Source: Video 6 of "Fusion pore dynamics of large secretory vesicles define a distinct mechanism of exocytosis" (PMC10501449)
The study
The authors film salivary glands dissected from third-instar Drosophila larvae and kept alive in culture medium. The gland cells secrete glue proteins from vesicles several µm wide that fuse with the apical cell surface. The study asks how the opening between vesicle and surface (the fusion pore) is controlled.

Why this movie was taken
To see myosin II in wild-type, untreated glands during different types of secretory event. Green is Sqh-mCherry, the tagged myosin II light chain, under its own promoter. There is no vesicle content marker: vesicles show as dark areas against the cytoplasmic green signal, and swelling is used to detect fusion. Four panels, each a different vesicle, carry the authors' class labels, left to right: MC (membrane crumpling), FC (full collapse), KAR(wAM) and KAR(w/oAM) (kiss-and-run with and without actomyosin). Spinning disk confocal; one frame per 15 s, from -00:15 to 05:00 (mm:ss), 00:00 being fusion. Scale bars 1 µm; magnification differs between panels.

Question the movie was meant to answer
Where and when does myosin II signal appear relative to the vesicle in each type of event, and what does the vesicle do?

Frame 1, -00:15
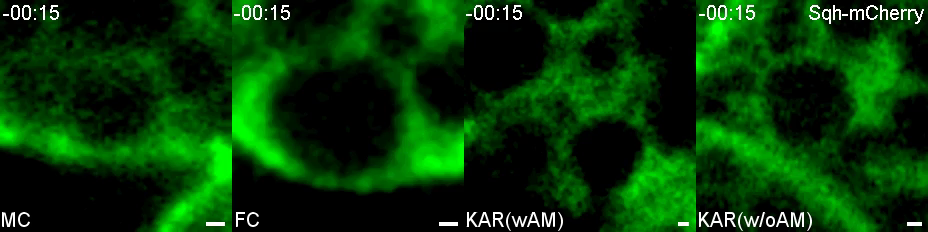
These are secretory cells of the larval salivary gland, packed with glue-filled vesicles several µm wide that must deliver viscous cargo across the apical membrane into the gland lumen. Sqh-mCherry reports the myosin II light chain, which sits partly in the cytoplasm and partly in the cortex under the apical membrane. Vesicles exclude it and so appear as dark voids.

In earlier work on this gland, a fused vesicle swells, then recruits actin and myosin II to its membrane. Contraction of that coat squeezes the cargo out and crumples the membrane, while the pore must stay open. The four panels ask whether myosin arrives in the same place and at the same time when a vesicle instead collapses into the surface or reseals after brief fusion.

One frame before fusion, all four vesicles are still intact and none carries a distinct myosin coat. The MC and KAR(w/oAM) vesicles lie behind a myosin-rich apical cortex, and the FC vesicle presses against the surface with only a thin layer of signal between it and the lumen. The stronger signal flanking the FC vesicle is broad and continuous with the surrounding cortex and cytoplasm, so it is probably not vesicle recruitment. The KAR(wAM) vesicle is bordered by ordinary cytoplasmic signal.

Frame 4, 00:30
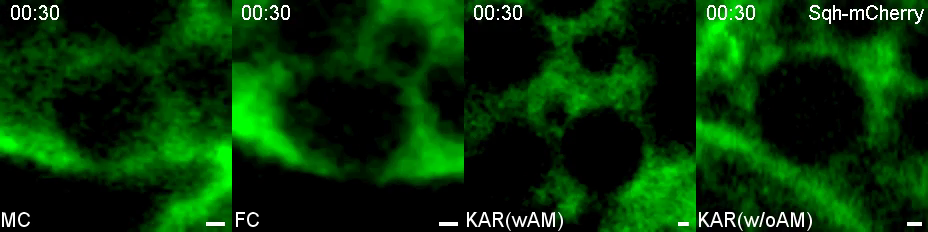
All four vesicles have now fused, but none has gathered a distinct myosin coat 30 s later, so the first shape changes come before any visible recruitment. The KAR(w/oAM) vesicle swells most, from about 5.1 to 7.1 µm across by 00:15, then only slightly more. The KAR(wAM) vesicle enlarges and rounds up from about 6 to 7.5 µm. The MC vesicle widens by a similar proportion, from roughly 4 to 5 µm, nearly all of it by 00:00, although its edge was faint before fusion. Earlier work attributed swelling after fusion to hydration of the glue (PMC4686765); membrane entering from the apical surface is another possibility. This marker shows neither the pore nor the cargo.

The FC vesicle behaves differently: after little swelling (6.3 to 6.7 µm), its basal side begins to move toward the lumen by 00:30, and the myosin layer between it and the lumen thins almost to a gap. That would fit a widening opening that lets the vesicle merge into the surface without a contracting coat. Myosin also weakens in the cortex under the MC vesicle from 00:00 while the flanking cortex does not, perhaps because the cortex is locally displaced or cleared, as cortical actin is at fusion sites in this gland (PMC4686765).

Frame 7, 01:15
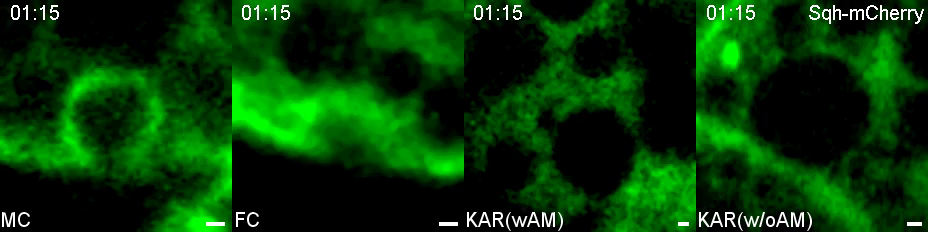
The MC vesicle now assembles its contractile coat. Myosin is only a vague border at 00:45, then outlines the vesicle by 01:00 and strengthens by 01:15, mostly on the basal and lateral sides and weaker toward the lumen. The void becomes rounder and slightly smaller, so squeezing may be starting. A coat weak near the pore would push glue toward the exit, though the pore itself is not visible.

The FC vesicle is nearly gone. Its basal side sweeps toward the lumen, leaving a shallow dip by 01:15. Shrinkage is under way by 00:45 with little signal on its membrane, and a thick myosin band builds behind it from 01:00. My earlier "without a contracting coat" therefore fits only the start of collapse. The band could be fresh recruitment, cortex flowing in from the flanks, or cytoplasm filling the space, so myosin may assist the later flattening.

Both KAR vesicles stay large and uncoated, showing that fusion does not promptly trigger recruitment in every case.

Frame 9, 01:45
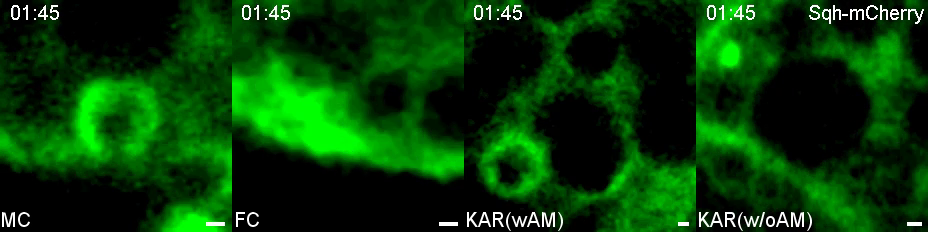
The MC vesicle is now being squeezed by its coat: as the ring narrows and its lumen shrinks, myosin thickens on the basal and lateral membrane. The ring stays open toward the gland lumen, clearly so by 01:30. Contraction that spares the pore region would drive viscous glue outward, though the narrowing coat cannot by itself show crumpled membrane.

The FC vesicle has flattened into the apical surface. Its remaining dip is filled by 01:30, and myosin then intensifies along that surface by 01:45. This late build-up, after the vesicle space has gone, suggests cortical rebuilding or inflow more than the force that started collapse.

The KAR(wAM) vesicle begins recruiting at 01:45, over a minute after fusion, as a partial myosin arc on one side; it has become less round but is still large. A smaller neighbour goes from a patchy border at 01:30 to a complete, brighter ring at 01:45, probably its own secretory event. The KAR(w/oAM) vesicle remains large and uncoated.

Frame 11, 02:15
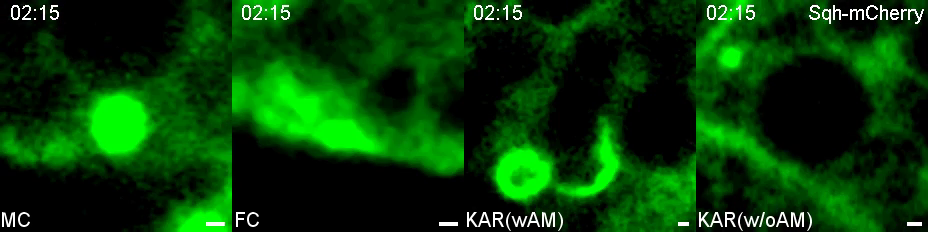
The MC vesicle has been squeezed until no open space is resolved. Its myosin ring thickens inward, leaves a small off-centre lumen at 02:00, and becomes a compact, myosin-dense body about 3 µm across by 02:15. The coat stays as a rounded mass beside the apical surface instead of flattening into it, unlike FC. This fits membrane folding up as glue leaves, although saturated signal hides any folds or pore.

The KAR(wAM) vesicle recruits much more strongly, but still on one side: its arc brightens and lengthens into a cup. The vesicle narrows and stretches away from the cup, toward a smaller uncoated vesicle on its far side. The strip of cytoplasm between them thins at 02:00 and is lost by 02:15, leaving one continuous dark column. Uneven tension may be driving the contents away from the coated side; the two vesicles may have merged or may only overlap in depth. The small neighbour's complete ring keeps tightening and its lumen nearly fills.

At the FC site, surface myosin holds at roughly twice its pre-fusion level and concentrates into a bright focus, so the rebuilt cortex persists after collapse. The KAR(w/oAM) vesicle remains large and uncoated.

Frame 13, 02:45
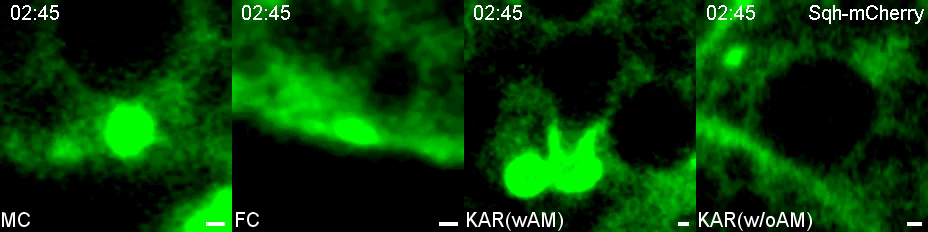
The KAR(wAM) vesicle is squeezed from one side and displaced. Myosin appears on the flank beside the small neighbour as a thin arm at 02:30. By 02:45 both arms have thickened and drawn together, and the base has filled with dense signal. Beyond the arm tips the dark space rounds up to nearly 8 µm, as wide as the vesicle before contraction, but centred about 7 µm farther from the cup's base, where the smaller uncoated vesicle lay. Contraction has therefore probably pushed the contents into an uncoated compartment instead of out, as expected if the pore is closed or tight. In other kiss-and-run events of this study, filmed with a glue marker, a glue-filled compartment likewise enlarges beside the contracting coat. Without a content or membrane marker here, I cannot exclude a separate unfused vesicle moving into view. The neighbour's coat has closed its lumen.

The MC body shrinks only slightly, so its fast squeezing phase is over, though its myosin stays dense. At the FC site, the deeper myosin begins to clear while the surface layer stays strong, leaving a bright focus on the cortex. The KAR(w/oAM) vesicle stays large and uncoated.

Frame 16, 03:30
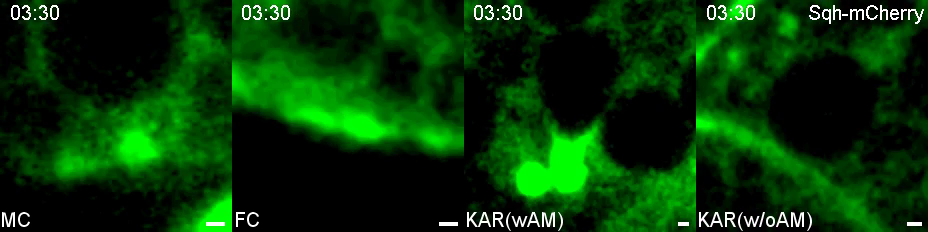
The MC vesicle moves past squeezing into the winding-down of its spent coat. Its compact body shrinks a little by 03:00, more by 03:15, and is under 2 µm across by 03:30, with fainter edges but a core still at the display's ceiling. Myosin may be leaving as the spent membrane is retrieved or absorbed, but saturation means that tighter packing or movement out of focus could also give this shrinkage.

The KAR(wAM) cup closes its own interior. The gap between its arms fills by 03:00, leaving short horns, and the myosin mass then narrows. The dark compartment beyond stays about 8 µm wide and uncoated, tapering into the cup by 03:30. A compartment at least as large as the original vesicle has thus survived strong contraction, which fits contents displaced from a resealed or tight pore, although a separate vesicle nestled there remains possible.

At the FC site, myosin extends along the surface as a patchy cortical band while the deeper signal continues to decline. The KAR(w/oAM) vesicle remains uncoated and at most narrows slightly, with no sign of collapse.

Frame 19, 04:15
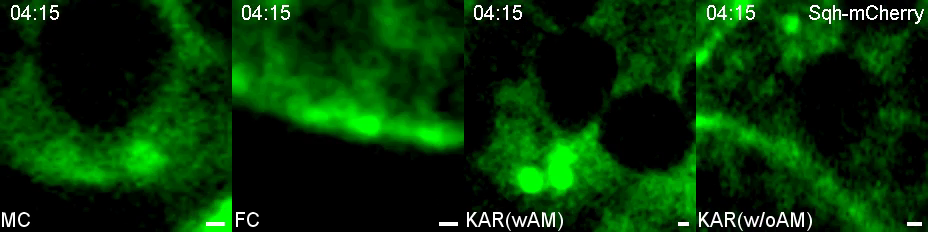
The MC site is returning to a resting apical surface. The spent body now loses myosin as well as size: its core falls below saturation from 03:45 while it shrinks to a focus just over 1 µm wide, still brighter than its surroundings. Concentration would have done the opposite, so the coat is probably disassembling. A broader myosin band fills in along the surface beside it, consistent with cortical rebuilding. A large neighbouring vesicle extends into the vacated cytoplasm, still uncoated.

The KAR(wAM) cup also winds down: its horns recede, its mass shrinks into two lobes, and by 04:15 only a faint arm leads toward the dark compartment. That compartment stays about 8 µm wide, so contraction is ending without emptying it. This fits a resealed, displaced vesicle shedding its coat better than simple release, though a separate vesicle is not excluded. The small neighbour's dense body shrinks too.

At the FC site, myosin narrows into a thinner cortical band with persistent foci, as the surface settles.

The KAR(w/oAM) vesicle now looks smaller and less sharply bounded, mostly at 04:15, as cytoplasmic signal moves in from one flank without forming a coat. A myosin-rich patch also brightens near its basal side. The vesicle may be shrinking or shifting after resealing, but the blurred edge also fits a move out of focus.

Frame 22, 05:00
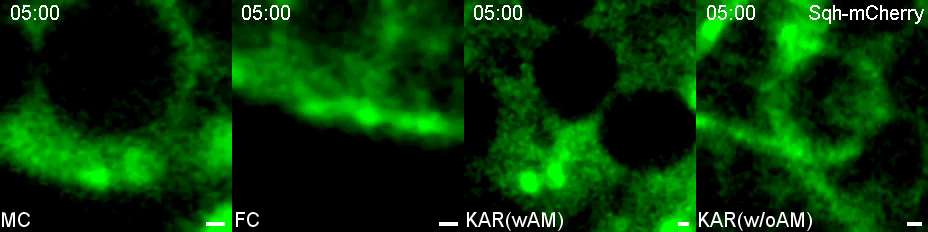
The KAR(w/oAM) site now departs from its long myosin-free state. Signal creeps in from one flank by 04:45, and by 05:00 a broad, diffuse rim, about 7 µm across and so close to the vesicle's former outline, surrounds a small, irregular remnant of the void. A curved strand joins the rim to the apical cortex. The cortex brightens only beside the vesicle, while cortex farther along dims, and the myosin-rich patch on the basal side keeps brightening. Such local gains favour late myosin recruitment, nearly five minutes after fusion, over a general focus shift. Another wild-type event classed as kiss-and-run without actomyosin in this study likewise gained an actin coat after about four minutes. However, signal fills the interior as a haze instead of forming the sharp ring seen in MC, so the vesicle's own movement out of the focal plane, or a neighbour's coat, remains possible. "Without actomyosin" is secure only for the earlier minutes.

The KAR(wAM) compartment loses its taper and rounds up while the adjoining myosin lobes shrink, as if local tension has been released. It remains large and uncoated at nearly 8 µm, so the cup's contraction did not empty it.

At the MC site, the spent body blends into a thickening cortical band, as the apical surface rebuilds. FC cortex holds its thin band and foci, essentially settled.

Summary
Larval salivary gland cells deliver viscous glue by fusing large vesicles with the apical membrane. In earlier work, an actomyosin coat then squeezes cargo out. Here the four events diverge after fusion (00:00), and none has a distinct myosin coat at 00:30.

The MC vesicle swells from roughly 4 to 5 µm and gains a myosin ring by 01:00. It contracts to a compact, myosin-dense body by 02:15, which shrinks and then dims from 03:45 as the coat apparently disassembles. The FC vesicle starts moving into the surface by 00:30 and is flat by 01:30. Myosin builds behind it from 01:00; the deeper signal later fades, while surface myosin persists as a thin cortical band.

The KAR(wAM) vesicle enlarges, then recruits a one-sided cup from 01:45. As the cup contracts, the dark space stretches away from it and joins the outline of a small vesicle beyond. A compartment of about 8 µm, as wide as the original, then remains to 05:00 while the cup dwindles. The KAR(w/oAM) vesicle swells from 5.1 to over 7 µm by 00:15 and stays large and uncoated for about four minutes. It then becomes smaller and indistinct, with diffuse myosin around it.

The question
The movie answers partly. Myosin placement and timing are clear for MC: a basal and lateral ring at 01:00–01:15, followed by shrinkage to a dense body at 02:15. In FC, collapse begins without visible vesicle recruitment (00:30), and myosin accumulates at the flattening surface from 01:00. In KAR(wAM), a partial coat appears at 01:45 and contracts through 03:30, apparently displacing the contents instead of releasing them. In KAR(w/oAM), no coat is seen through 04:15; the 05:00 signal suggests late recruitment but is ambiguous.

Pore closure, cargo release and membrane folds are not visible. Single examples cannot show how typical these timings are, or that myosin causes each outcome.

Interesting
1. The KAR(wAM) cup contracts while a compartment as large as the original vesicle appears beyond it, and a small neighbour's complete ring closes. With the pore shut, a partial coat might push glue inward, perhaps into an adjoining vesicle. Glue-marked kiss-and-run events of the same study also show a glue compartment enlarging beside a contracting coat. Confidence: high in the pattern, moderate in displacement, low in any merger. Test: volumetric imaging with membrane and glue markers.

2. The MC coat is weak toward the lumen, and cortical myosin thins there from 00:00. Local exclusion could keep the pore open while the rest contracts; cortical actin is known to clear at fusion sites (PMC4686765). Confidence: moderate in the asymmetry, low in the mechanism. Test: image myosin with a pore-membrane marker and active Rho1, then recruit a Rho activator there optogenetically.

3. The KAR(w/oAM) site gains a diffuse rim at 04:45–05:00, with the cortex brightening only beside it. This could be delayed recruitment, perhaps after a second fusion, suggesting that some "without" events are merely late; another such event in the study gained an actin coat at about four minutes. Confidence: low to moderate. Test: longer z-stacks with a vesicle membrane marker and an extracellular dye to report pore state.

